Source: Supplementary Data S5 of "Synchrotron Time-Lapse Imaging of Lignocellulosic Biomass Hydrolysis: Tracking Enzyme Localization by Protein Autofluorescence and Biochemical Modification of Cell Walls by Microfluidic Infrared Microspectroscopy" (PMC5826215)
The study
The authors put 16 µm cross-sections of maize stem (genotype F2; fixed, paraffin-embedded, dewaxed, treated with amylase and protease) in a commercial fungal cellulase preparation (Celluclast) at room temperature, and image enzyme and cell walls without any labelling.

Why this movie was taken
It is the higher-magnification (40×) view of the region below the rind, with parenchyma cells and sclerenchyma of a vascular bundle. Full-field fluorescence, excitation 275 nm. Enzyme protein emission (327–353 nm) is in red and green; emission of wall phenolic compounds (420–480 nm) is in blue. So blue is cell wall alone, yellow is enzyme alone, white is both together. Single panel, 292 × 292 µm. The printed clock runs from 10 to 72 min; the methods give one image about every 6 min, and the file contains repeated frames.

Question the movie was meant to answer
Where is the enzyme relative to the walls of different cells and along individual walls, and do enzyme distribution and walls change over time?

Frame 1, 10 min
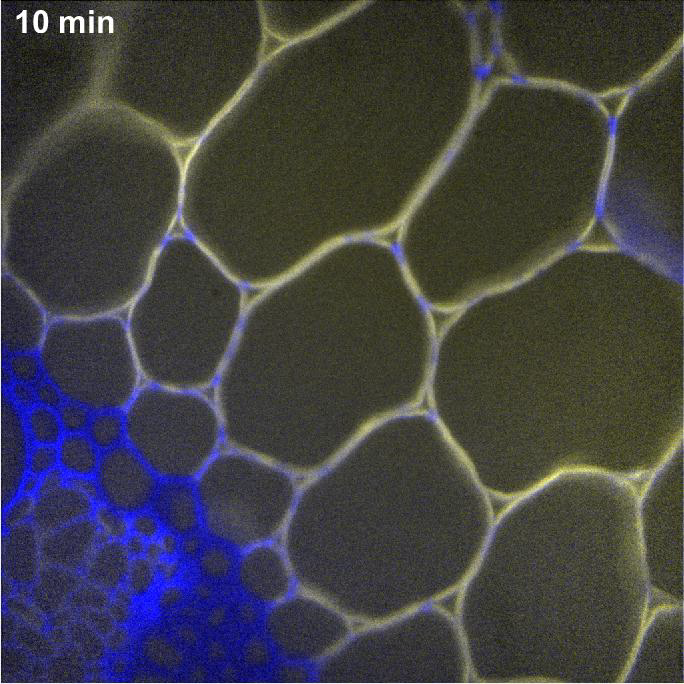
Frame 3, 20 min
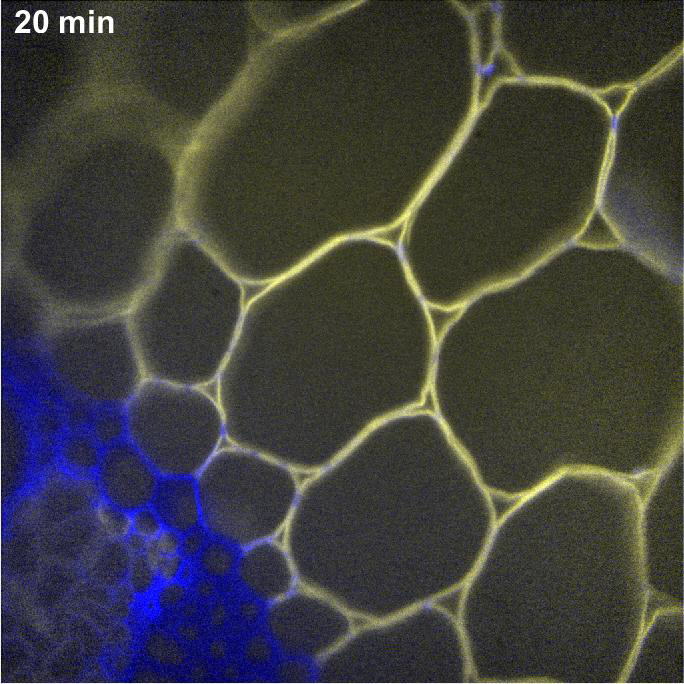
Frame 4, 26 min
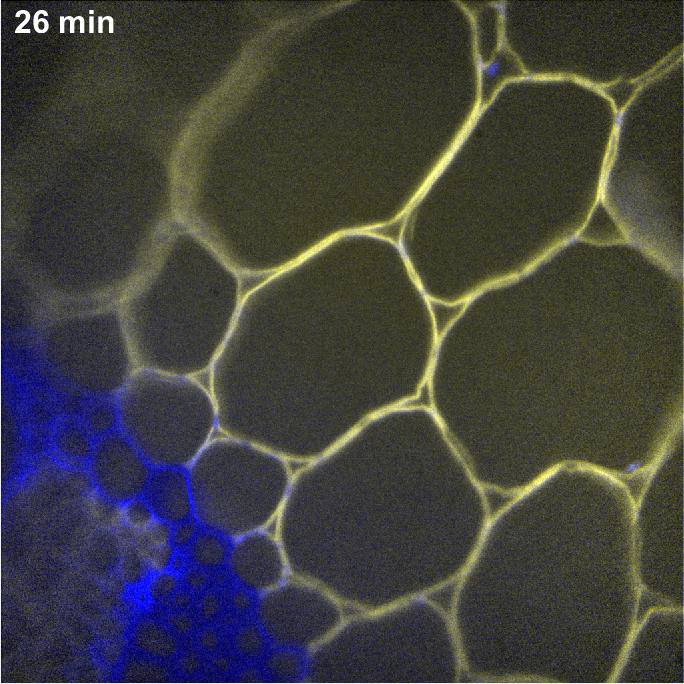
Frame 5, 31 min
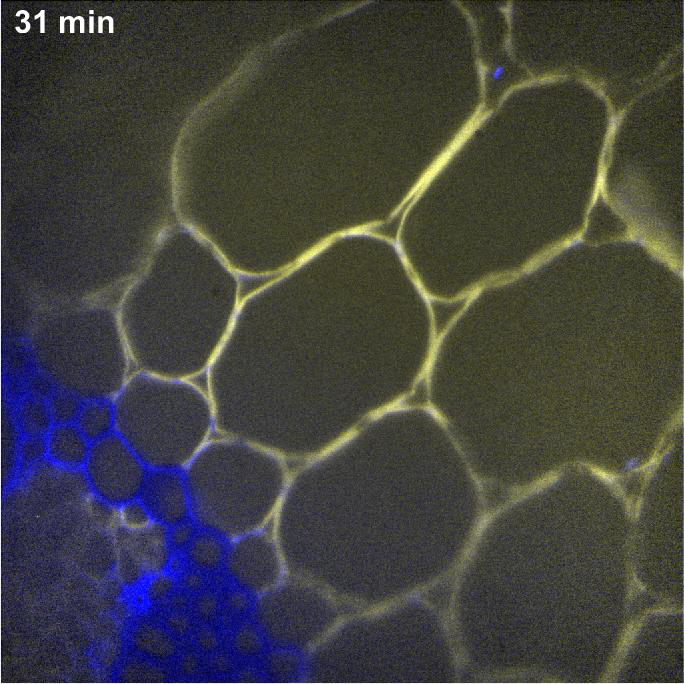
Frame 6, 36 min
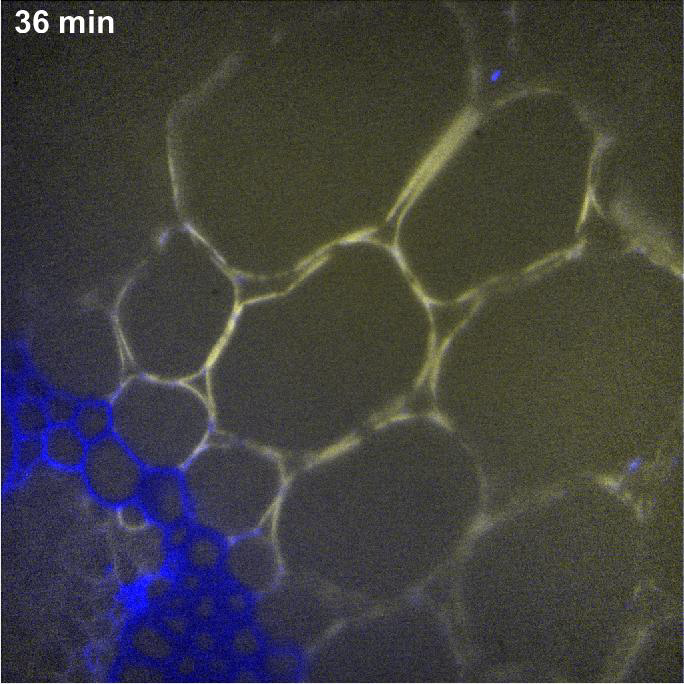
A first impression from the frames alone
Wall collapse behaves like a threshold: loading, a plateau with walls that look intact, then near-synchronous failure. Frames: wall-bound enzyme rises to 20 min and levels off at 26 min while almost every wall is still continuous. Breaks then spread at 36 min, and only fragments remain at 41 min. Earlier measurements in these notes put the parenchyma phenolic loss by 26 min at about a quarter, against under a tenth in the in-focus sheath. Inference: hydrolysis is hidden during the plateau, and the connected network fails when remaining cellulose and middle-layer adhesion drop below what holds it together. Bound enzyme alone would then be a poor readout of remaining strength.

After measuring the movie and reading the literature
Enzyme-loaded plant walls fade, then break up
In one maize section, all 21 measured parenchyma walls still looked continuous 31 minutes into digestion and then disappeared over about a quarter of an hour, each fading over several minutes; no test of wall strength exists, so a shared mechanical breaking point is not shown.

The central claim, that walls fail at a shared strength threshold, cannot be tested here: no stiffness, no sugar release from these walls and no enzyme-free UV time course exist. What follows concerns 21 parenchyma walls in one maize section.

The sequence is real. When cellulase reaches the unlignified walls it keeps accumulating: enzyme rose from 10 to 20 min in 19 of 21 walls, and 15 of 21 held at least 90% of their maximum at 26 min. All 21 were still continuous at 31 min, against 13 at 36 and 4 at 41.

Collapse is clustered but not a single event. Half-loss fell between 30 and 38 min in 16 of 21 walls, with a full range of 24-41 min. Every wall took longer than one frame interval to fade, median 8.3 min, and none lost 80% in one step. Gaps usually follow material loss: blue was under half its maximum one frame earlier in 15 of 21 walls. Six walls went the other way, with 55-73% left. Simple dimming predicts continuity better than all-or-none loss at 36 and 41 min (19 and 15 of 21 walls), but not at 46 (8 of 21), and the model is partly circular. Splitting between neighbouring walls is visible, so an adhesion step stays possible.

The early phenolic loss does not show hidden digestion. The 18 best-focused walls lost 18% by 26 min; the undigested sheath lost 15-26% with lumen subtraction and 9-15% without. Bleaching may account for most of it. Excess loss is clear from 31 min.

Hidden digestion gains support from other sections in the paper. In 4 of 4 spectra of this cell type, about 43-79% of the main sugar band was gone by 30 min (S4), and the example series falls without a step. Bound enzyme is therefore probably a poor measure of remaining wall, but carrying this over to these walls is inference.

Both 10x movies repeat the rise and loss, more staggered and without a flat plateau.

The source paper already gives the sequence and times. The same group's maize particle study, read here, reports sugar release before physical break-up and the weakening explanation. Only per-wall timing is added. Imaging every minute, with enzyme-free UV controls and stiffness measurements, would decide between fading and failure.

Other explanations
(1) Mechanical or adhesion threshold with network failure (about 25%). FOR: accelerating loss; 21 of 21 walls continuous at 31 min and 4 of 21 at 41; 16 of 21 half-losses within 8 min; adjacent walls split; 6 of 21 first gaps follow a frame with over half the blue left; slightly more gaps at 36 min than dimming predicts (8 of 21 walls, p=0.066). AGAINST: no force measured; 0 of 21 one-step losses; neighbours only weakly alike (Moran's I 0.21, p=0.07, 29 pairs).
(2) Focus and movement (contributes; about 5% as sole cause). FOR: upper-left walls blur at 20-26 min and walls move up to 28 px. AGAINST: the 18 best-focused walls and both 10x movies give the same order.
(3) UV bleaching (likely explains much of the early blue loss, not the collapse). FOR: undigested sheath loses 15-26% by 26 min after lumen subtraction. AGAINST for collapse: lower sheath keeps about 70% and S2/S3 resistant tissue 75-90%, while parenchyma reaches under 10%.
(4) Illumination slowing digestion at field centre (about 10% as contributor). FOR: half-loss is earlier away from centre in S5 (rho -0.68, 21 walls) and S2 (-0.35, 60 tiles). AGAINST: S3 -0.19, p=0.11, 73 tiles; focus and tissue type are confounded.

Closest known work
Nearest: PMC5826215 (opened), the source, with the same sequence and times; it lacks the per-wall counts, bleaching comparison and threshold idea. Nearest for the mechanism: PMC7786969 (opened): in one maize particle fraction about 30% of total sugars was released before 30 min with little size change, then particle number fell dramatically, explained as chemical weakening then break-up; differs in stirred powder, not single walls. PMC4169484 (opened): strength-loss model of fibre breaking under mixing forces. PMC4062648 (opened): pulp fibres fragment early, at under 20% yield, then erode; opposite order. PMC12870866 (opened): spruce time-lapse data with enzyme-free controls. Left as new: only per-wall timing in one section; no new mechanism.

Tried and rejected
Whole-field rigid registration gave unreliable shifts of 10-27 px. Fixed wall masks smear as walls move. One segment left the field and made averages undefined; dropped, 21 remain. Distance from bundle did not predict failure (rho -0.31, p=0.17), nor did enzyme at 10 min (rho -0.09, p=0.70) or maximum enzyme (rho 0.25, p=0.28); starting blue did modestly (rho 0.51, p=0.02) and so did blue kept at 26 min (rho 0.61). My first wording, that spread alone refutes synchrony, was too strong: 16 of 21 walls fall within 8 min and the focused-wall SD is 3.1 min. The dimming model is partly circular and does not beat all-or-none loss in most walls at 46 min (8 of 21).

